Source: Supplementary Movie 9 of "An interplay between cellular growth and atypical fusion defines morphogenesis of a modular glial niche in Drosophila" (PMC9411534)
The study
Cortex glia (CG) form a meshwork around neural stem cells and their progeny in the larval central nervous system. The authors ask how individual glial cells build this network and how neighbouring glial territories relate to each other.

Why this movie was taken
It is one of several FLIP (fluorescence loss in photobleaching) tests on an explanted larval brain, live in culture medium. CoinFLP randomly labels CG with cytosolic GFP (green, CG>GFP) or cytosolic mCherry (magenta, CG>mCherry); places with both look whitish. The authors chose a GFP clone with a part that also contains mCherry and a border with mCherry-only glia. Here mCherry is bleached repeatedly in a small area of the double-labelled part with higher GFP; GFP is not the bleached colour. The bleached area is not outlined in the frames. Single panel, one confocal plane, 100 continuous acquisitions; the printed clock runs from 00:00 to 02:17 (units not stated, probably min:s). Scale bar 5 µm.

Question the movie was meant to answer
When mCherry is bleached continuously in one small area, does mCherry signal change elsewhere in the field, and if so where and how far?

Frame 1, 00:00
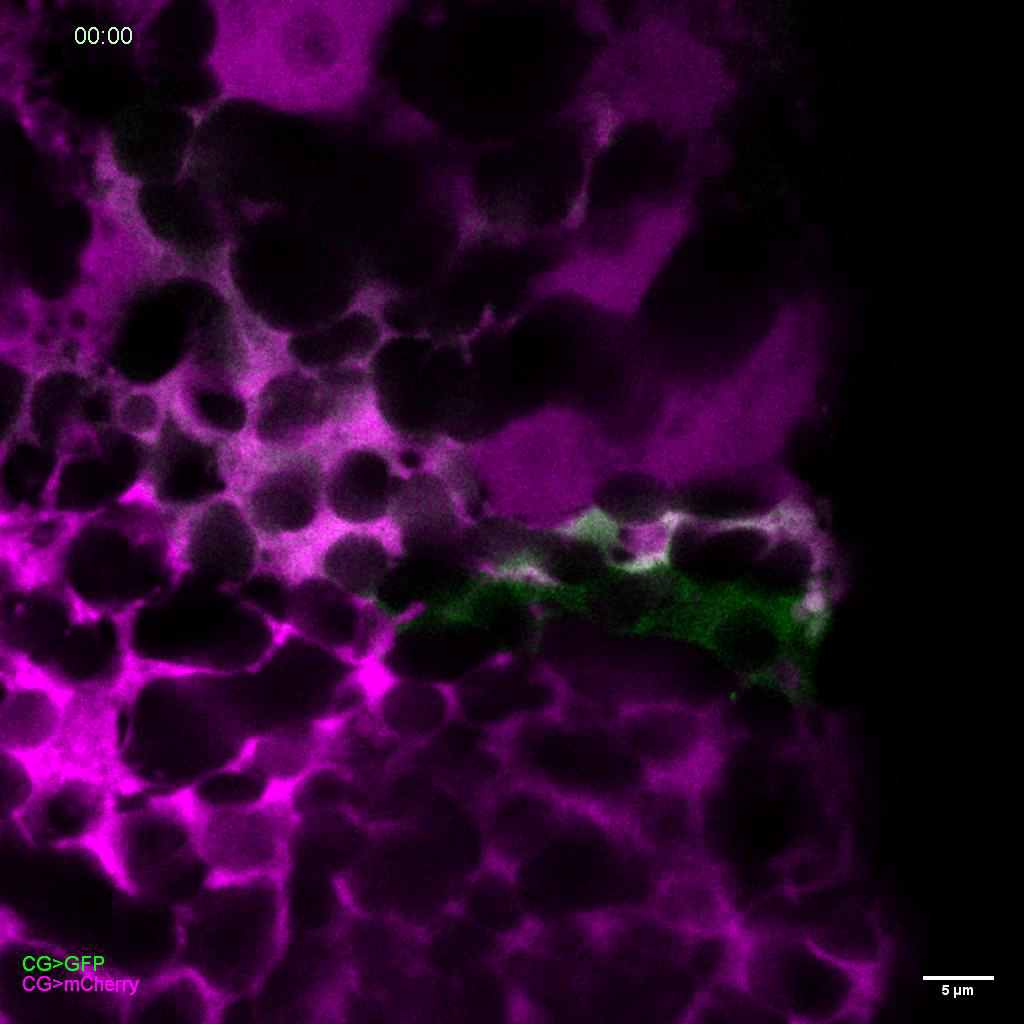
Cortex glia enclose neural stem cells and their neuronal progeny in thin cytoplasmic sheets, supporting them metabolically and keeping lineages apart. The labelled glial cytoplasm forms a lattice here, and its dark rounded gaps are mostly unlabelled neural cell bodies, seen in one thin slice through a three-dimensional mesh. Broader pools, one holding a nucleus-like disc near the top, are probably thicker glial cell bodies.

CoinFLP normally makes each genome copy express one reporter or the other, so cytoplasm with both needs explaining. Neighbouring glia may have fused or shared cytoplasm, or one polyploid or multinucleate cell may have recombined differently among its genome copies. Sheets thinner than the optical section could also merely overlap.

Before any visible loss, mCherry fills several territories at different levels. It is strongest in the network deep to the clone and weaker in much of the mesh nearer the surface. GFP and mCherry coincide strongly in a narrow strip by the brain surface and more weakly in a deeper mesh, while a GFP-dominant band borders mCherry-only glia. These sharp steps suggest barriers to free mixing, but do not prove them. Repeated bleaching will test this: mCherry in continuous cytoplasm should drain toward the bleached spot, while mCherry behind intact membranes should persist.

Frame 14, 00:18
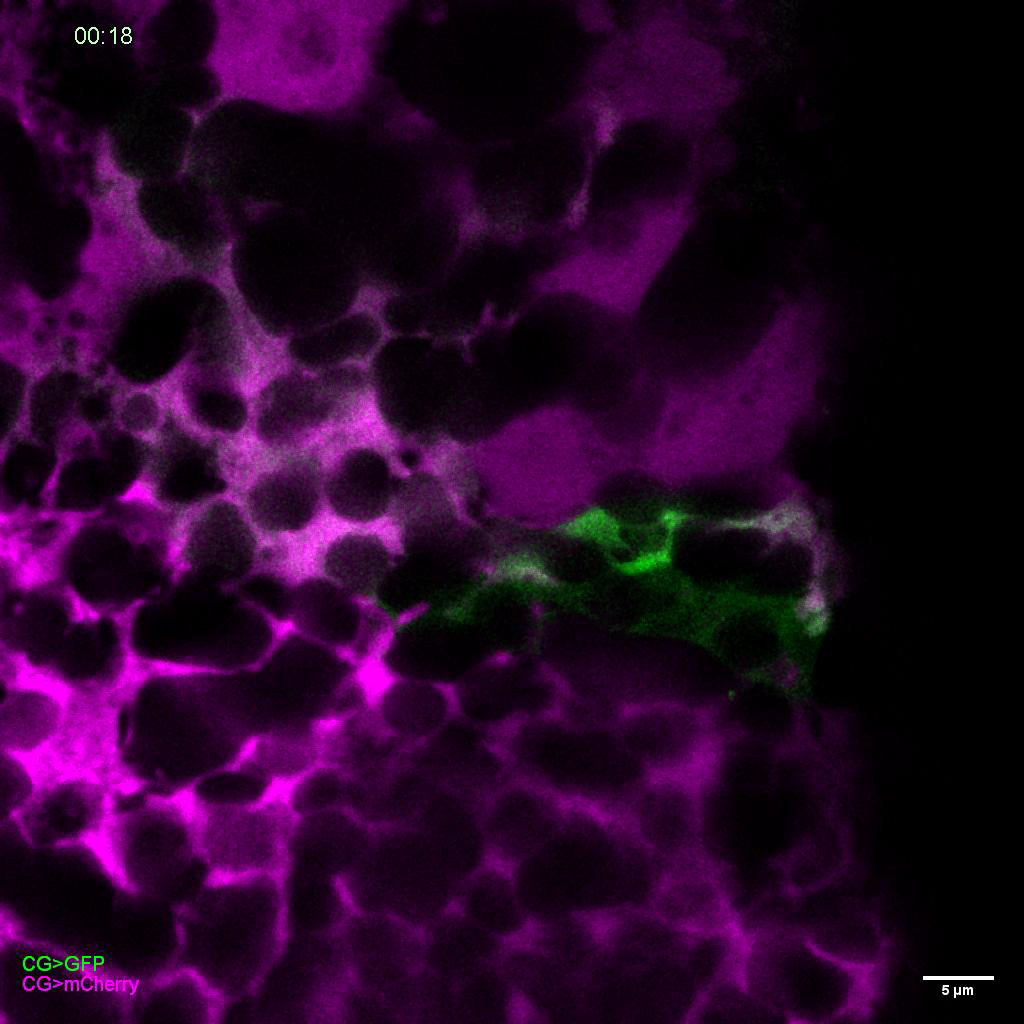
The glial cytoplasm in the middle of the double-labelled strip has lost nearly 90% of its mCherry but kept its GFP, so the structure is intact and only one fluorophore was destroyed. About three-quarters of this loss occurs by 00:02, including in the small mCherry-rich pocket the strip encloses. That speed and sharp focus suggest this is, or includes, the directly bleached area, so the loss here does not yet demonstrate exchange. The GFP-bright swelling just deep to it loses mCherry more gradually, about 40% by 00:02 and two-thirds by now, probably by fast diffusion into the centre or by lying at the edge of the bleaching beam.

The flanks are more informative. The patch further on the deeper side and the inner neck of the arm reaching toward the brain surface have each lost roughly a third of their mCherry, and the outer end of the arm about a quarter, while their GFP holds. This probably reflects diffusion through narrow cytoplasmic connections, though stray bleaching so close by could contribute.

The large mCherry-only territory almost touching the strip shows no clear loss, nor do the deeper mesh and the bright network. Intact membranes probably separate these from the bleached cytoplasm, although slow exchange could still emerge.

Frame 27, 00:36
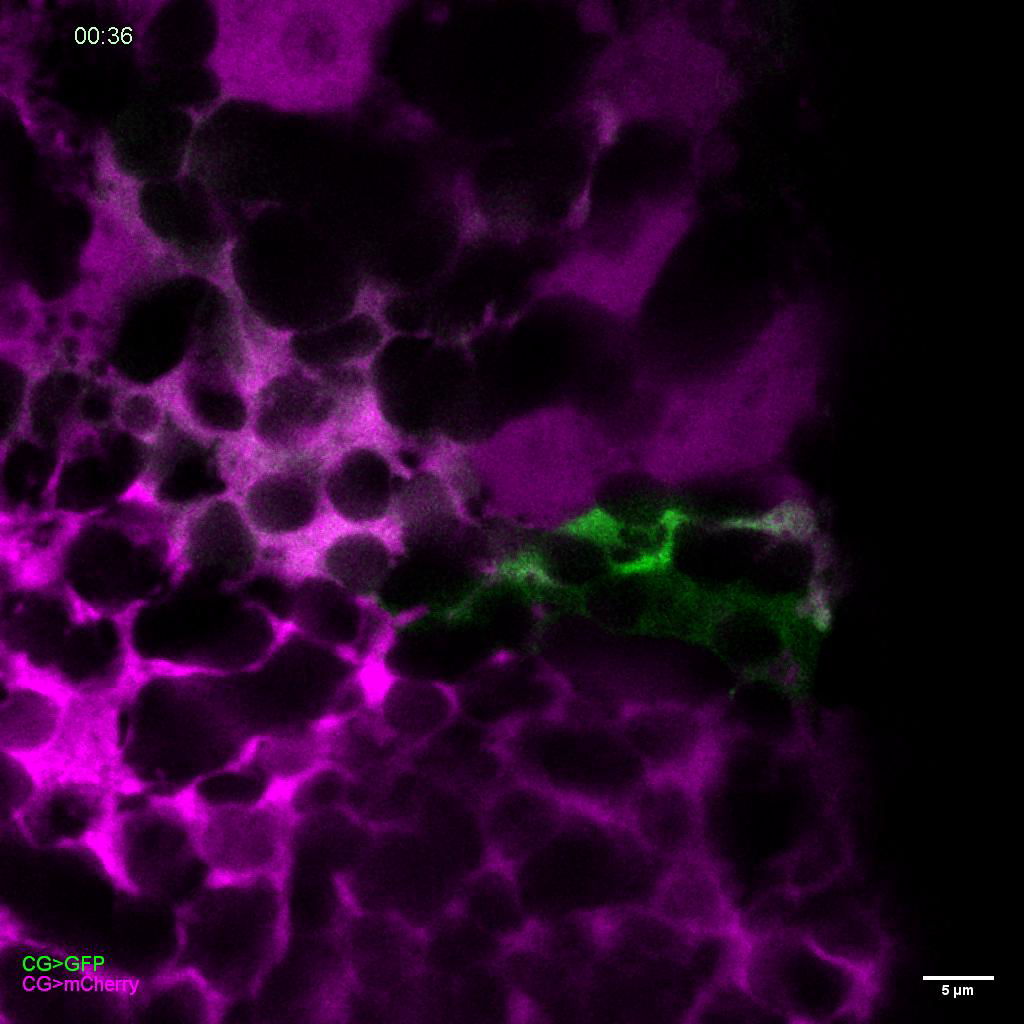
The double-labelled glial cytoplasm is now draining slowly from both flanks. By 00:36 the patch on the deeper side of the bleached centre has fallen to a little under half of its starting mCherry and the inner neck of the surface arm to about half, while the outer end of the arm still holds about two-thirds; GFP is kept in all three. The centre stays depleted, acting as a sink that any incoming mCherry does not visibly refill. Loss that weakens outward along the arm fits one continuous cytoplasm whose thin sheets and necks slow diffusion. The patch drains slightly ahead of the neck although it lies no nearer the centre, so the arm is probably reached by a narrower or longer route.

The mCherry-only territory beside the centre has dimmed by only 6–8%, against 2–4% in glia far away, although parts of it lie nearer than the draining patch. Stray bleaching therefore cannot account for most of the patch's loss, and an intact membrane at this border is favoured, though a large pool could hide a small leak. The deeper double-labelled mesh holds steady, so sharing both reporters does not by itself mean belonging to this compartment.

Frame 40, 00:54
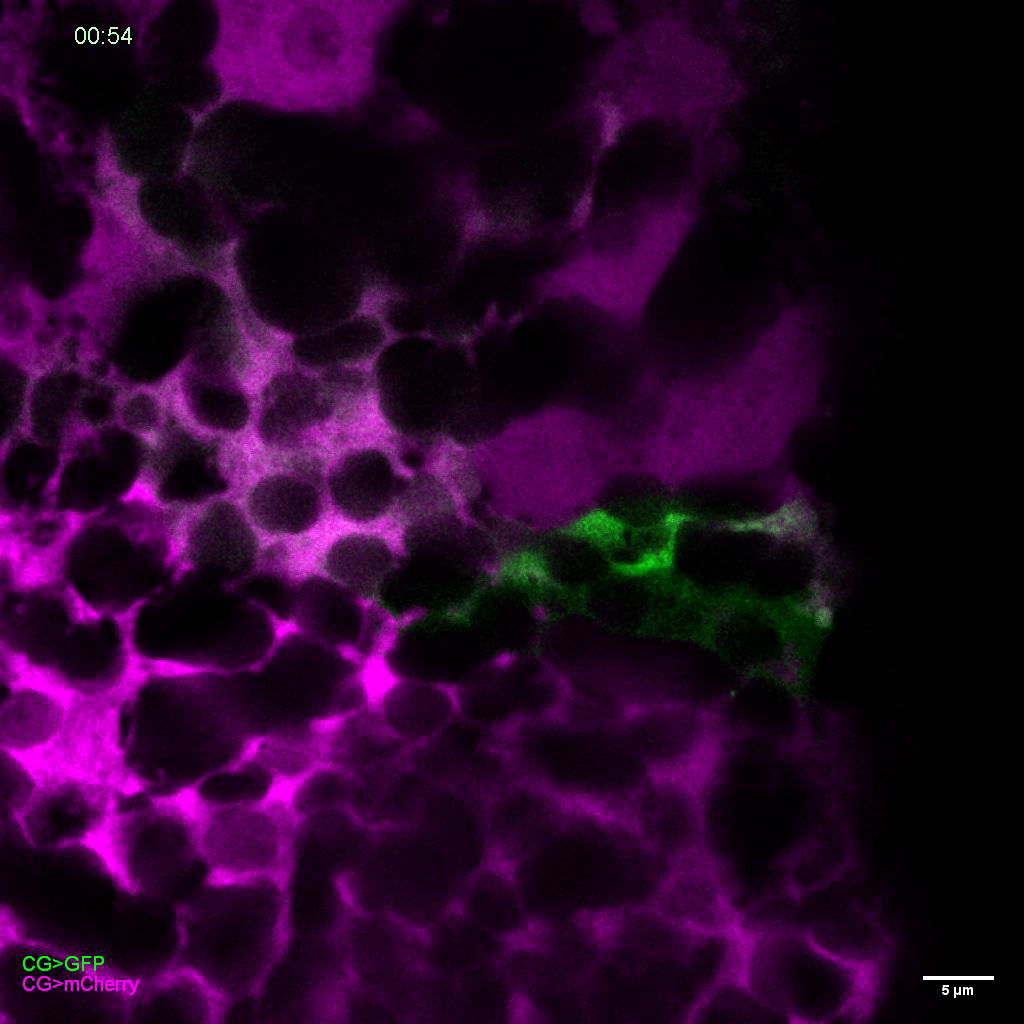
The double-labelled compartment keeps draining, more slowly now. The patch on the deeper side of the bleached centre falls to about a third of its starting mCherry and looks GFP-dominant, but it is not yet empty. The surface arm turns greyer along its length, its inner neck down to somewhat under half and its outer end to just over half. The change is gradual, with no sudden step, as expected if mCherry diffuses through thin glial processes into a sink that bleaching keeps empty. The difference between the two flanks probably reflects how tightly each is connected, or how much mCherry each holds, including cytoplasm outside this plane. Rounded double-labelled bodies at the brain surface lose GFP as well, so part of their dimming is probably a shift of the plane.

The adjoining mCherry-only territory is now dimming slightly but steadily, down about 10% against 4–5% in distant glia. Stray bleaching light or a slow leak could cause this; either is small beside the loss within the strip. The bright deep network and the deeper double-labelled mesh show no comparable loss, although the network's brightest parts are saturated and would hide a small one. The contrast still favours membrane boundaries.

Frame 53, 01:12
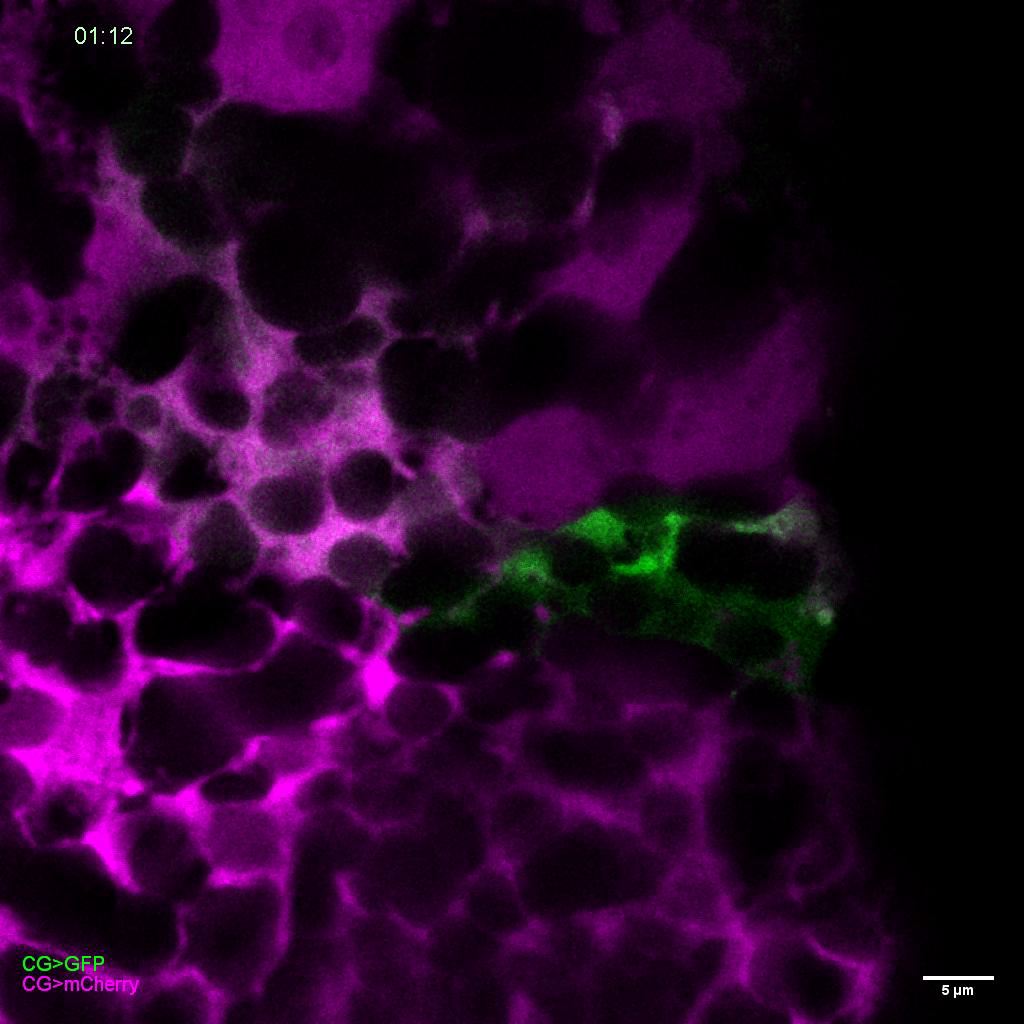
Both flanks of the double-labelled glial cytoplasm are still giving up mCherry slowly. The patch on the deeper side drops from about a third to about a quarter of its starting level, and the outer end of the arm at the brain surface from just over half to just under half, shifting from pinkish grey to a greener grey. Both keep nearly all their GFP, so mCherry is leaving rather than the processes retracting or drifting out of focus. The flanks therefore seem to drain into the same sink at different rates, partly because the arm's end is farther away and probably also because it connects through a thinner or longer sheet, or draws on more cytoplasm outside this plane.

The neighbouring mCherry-only glia, which run right along the strip, continue a slow decline, now roughly 13% against about 5% in distant glia. They keep far more mCherry than any part of the strip, so a wide cytoplasmic opening is unlikely, but a slow leak and stray bleaching light cannot be told apart here. The deeper double-labelled mesh and bright network change no more than distant glia do. The strongly draining compartment has not visibly widened; its far end is catching up, which fits slow diffusion within a membrane-bounded territory.

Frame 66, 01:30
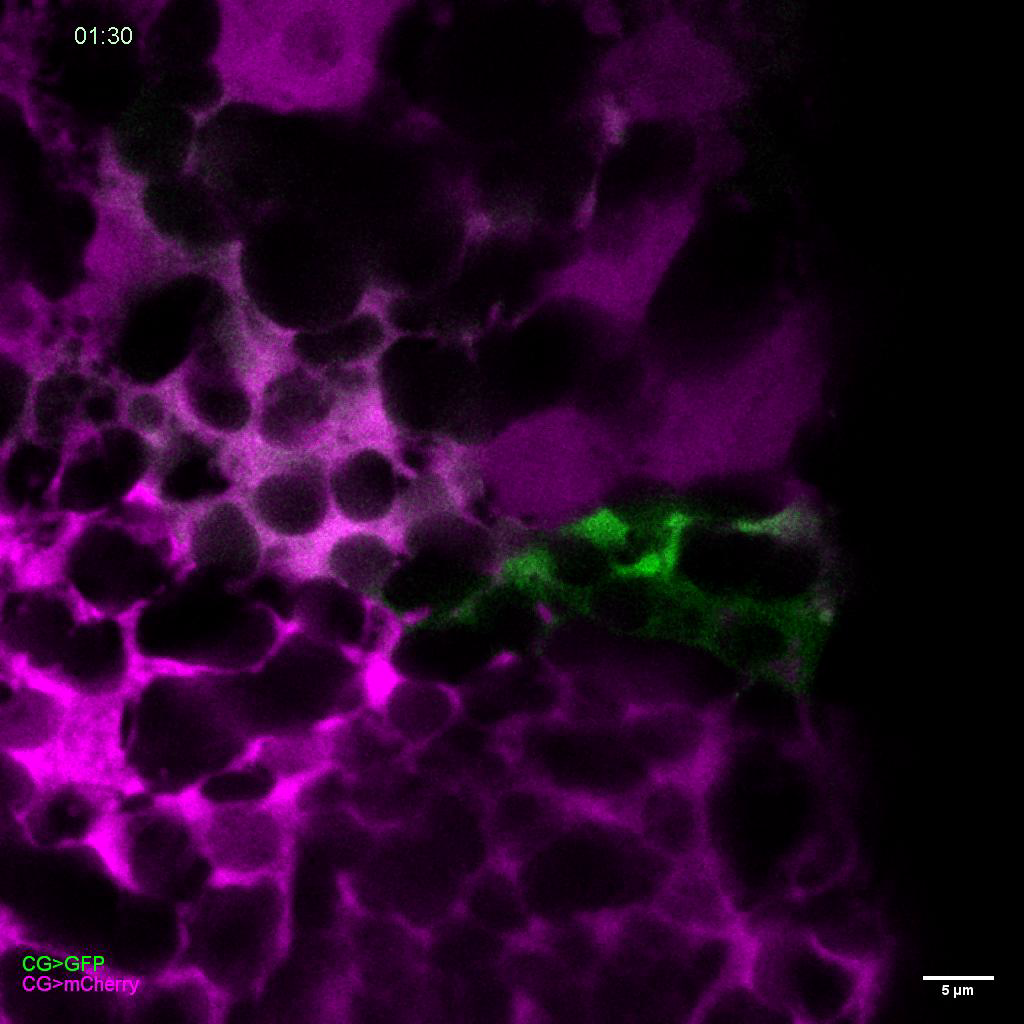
The double-labelled glial compartment is close to a steady state, with only small further losses of mCherry. The patch on the deeper side settles at about a fifth of its starting level, while the inner neck of the surface arm falls to about a third and the arm's outer end to a little over 40%. The plane sampled is shifting slowly, and the rim at the brain surface loses GFP as well, so part of the dimming there is not drainage. The bleached centre shows no visible refilling. The residual mCherry at the arm's tip probably reflects slow supply through thin sheets or from cytoplasm outside this plane; a separate mCherry-containing process overlapping it is also possible.

The mCherry-only glia bordering the strip have now lost about 12–15%, two to three times the loss in distant glia, and a little more at the edge nearest the strip. Stray bleaching light would give this pattern, and so would a very slow leak. The deeper double-labelled mesh and the bright network change little. Strong exchange has therefore not visibly spread beyond the strip after about 90 clock units of bleaching, which still supports a membrane-bounded territory.

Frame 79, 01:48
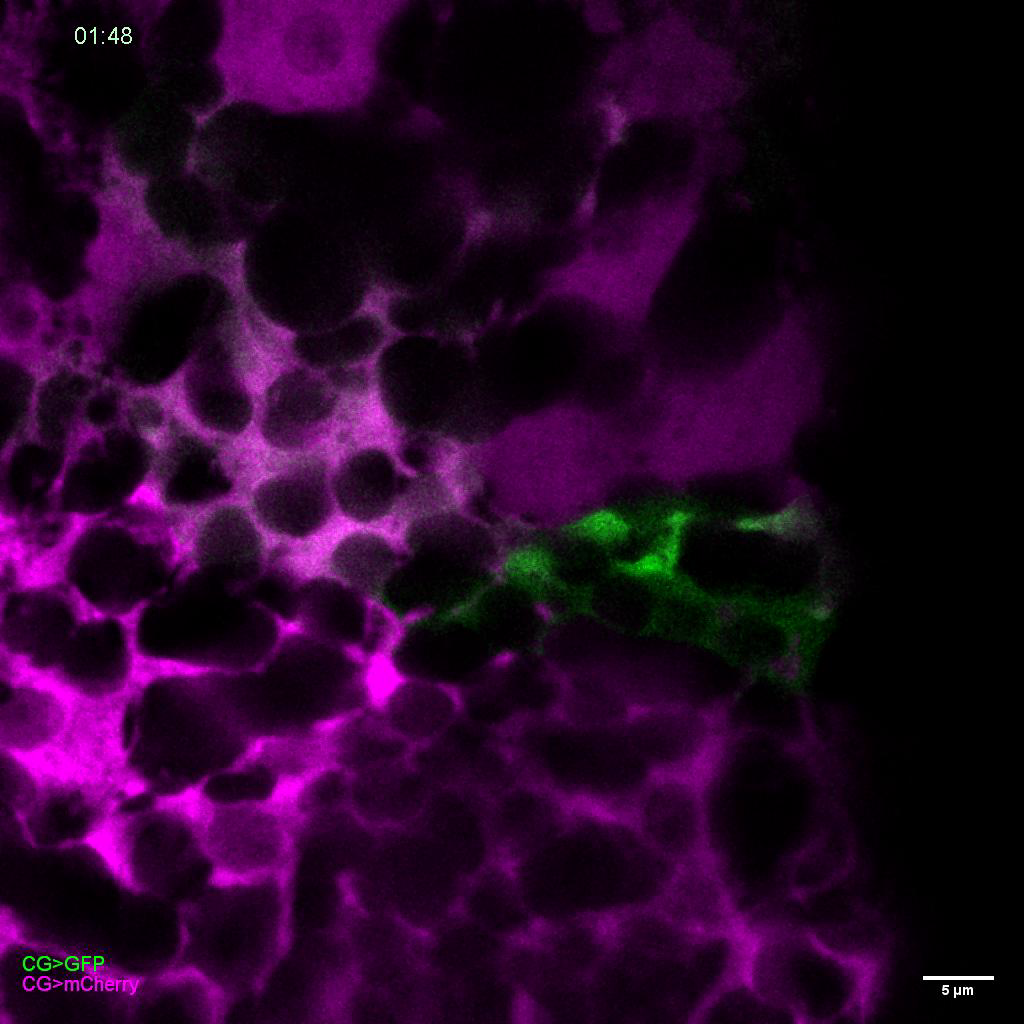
The double-labelled glial compartment is near steady state, with a slow remaining loss of mCherry. Its bleached centre and deeper patch remain GFP-dominant, so bleaching still removes any mCherry that arrives. The arm at the brain surface keeps a faint greyish remnant at its outer end; its mCherry falls slightly further, but its GFP begins to dim too, so much of this change is the plane shifting. That remnant probably lies in cytoplasm that is poorly connected to the sink, or belongs to an overlapping process.

The mCherry-only glia beside the strip look evenly labelled to the eye, yet they have dimmed by 15–19% since the start, against 5–6% in distant glia, with a shallow dip toward the strip. A broad cytoplasmic opening should have drained this pool far more, as it did the strip's own flanks. Out-of-focus bleaching light reaching these nearby cells probably explains the decline, but a narrow, slow leak would look similar. The deeper double-labelled mesh and bright network change no more than distant glia do. The contrast in size of loss still fits a membrane boundary around the draining territory, though not a perfectly tested one.

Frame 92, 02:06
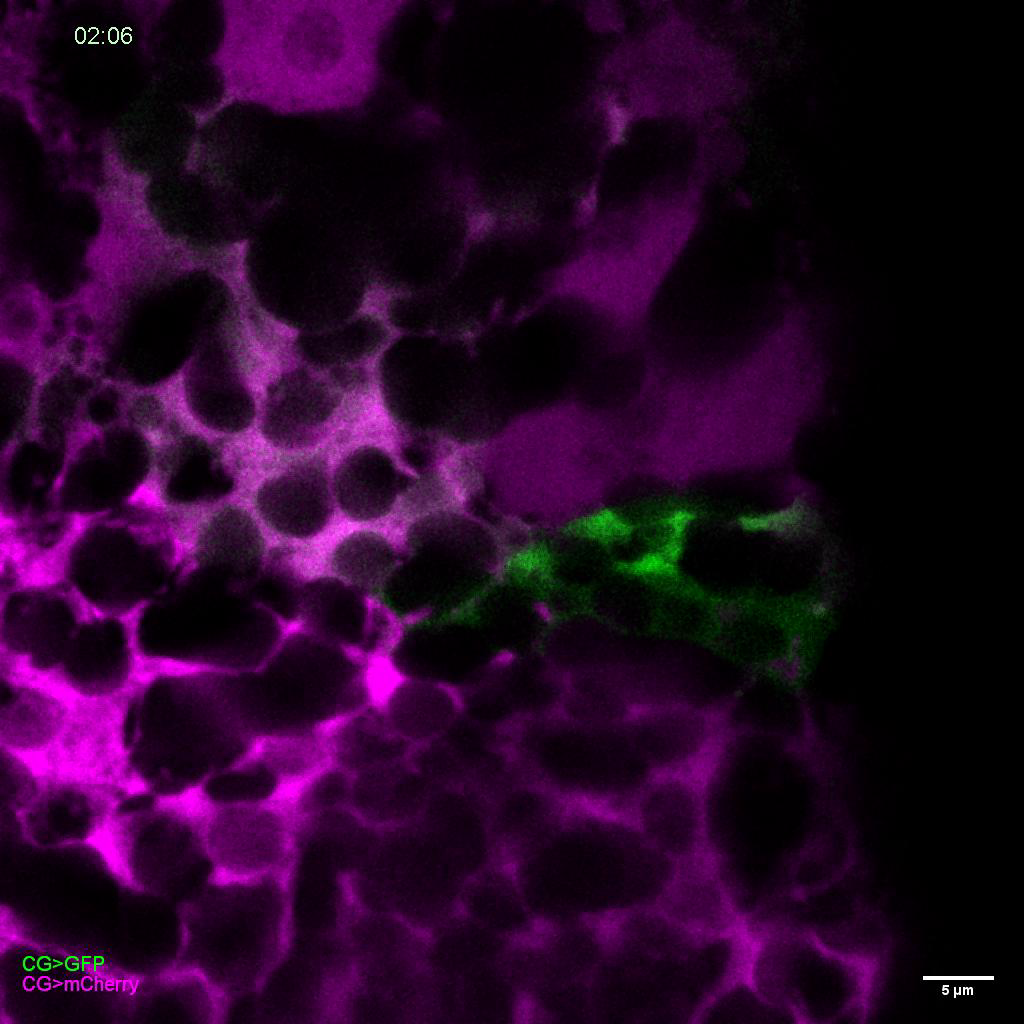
The double-labelled glial compartment shows very little new mCherry loss relative to GFP. The bleached centre stays almost empty and the deeper patch GFP-dominant at about a fifth of its starting mCherry, while the tip of the surface arm keeps its faint greyish remnant, now dimming in both reporters as the plane shifts. Whatever mCherry could reach the sink quickly has probably gone, leaving a pool that is poorly connected or belongs to an overlapping process.

The deeper double-labelled mesh is now the most telling comparison. Pale processes at its edge lie within a few micrometres of the drained patch, closer to it than the surface arm is, yet they keep their mCherry; small changes of outline there look like tissue or focal shift. The mesh as a whole has dimmed only about as much as distant glia. The bordering mCherry-only glia have dimmed more, by about 17–21%, but still far less than the strip's flanks at similar or greater distances. Strong loss therefore seems to follow cytoplasmic continuity rather than distance, extending a little over 20 µm along one territory. The GFP-dominant band had little mCherry to lose, so this test says little about whether it is connected too.

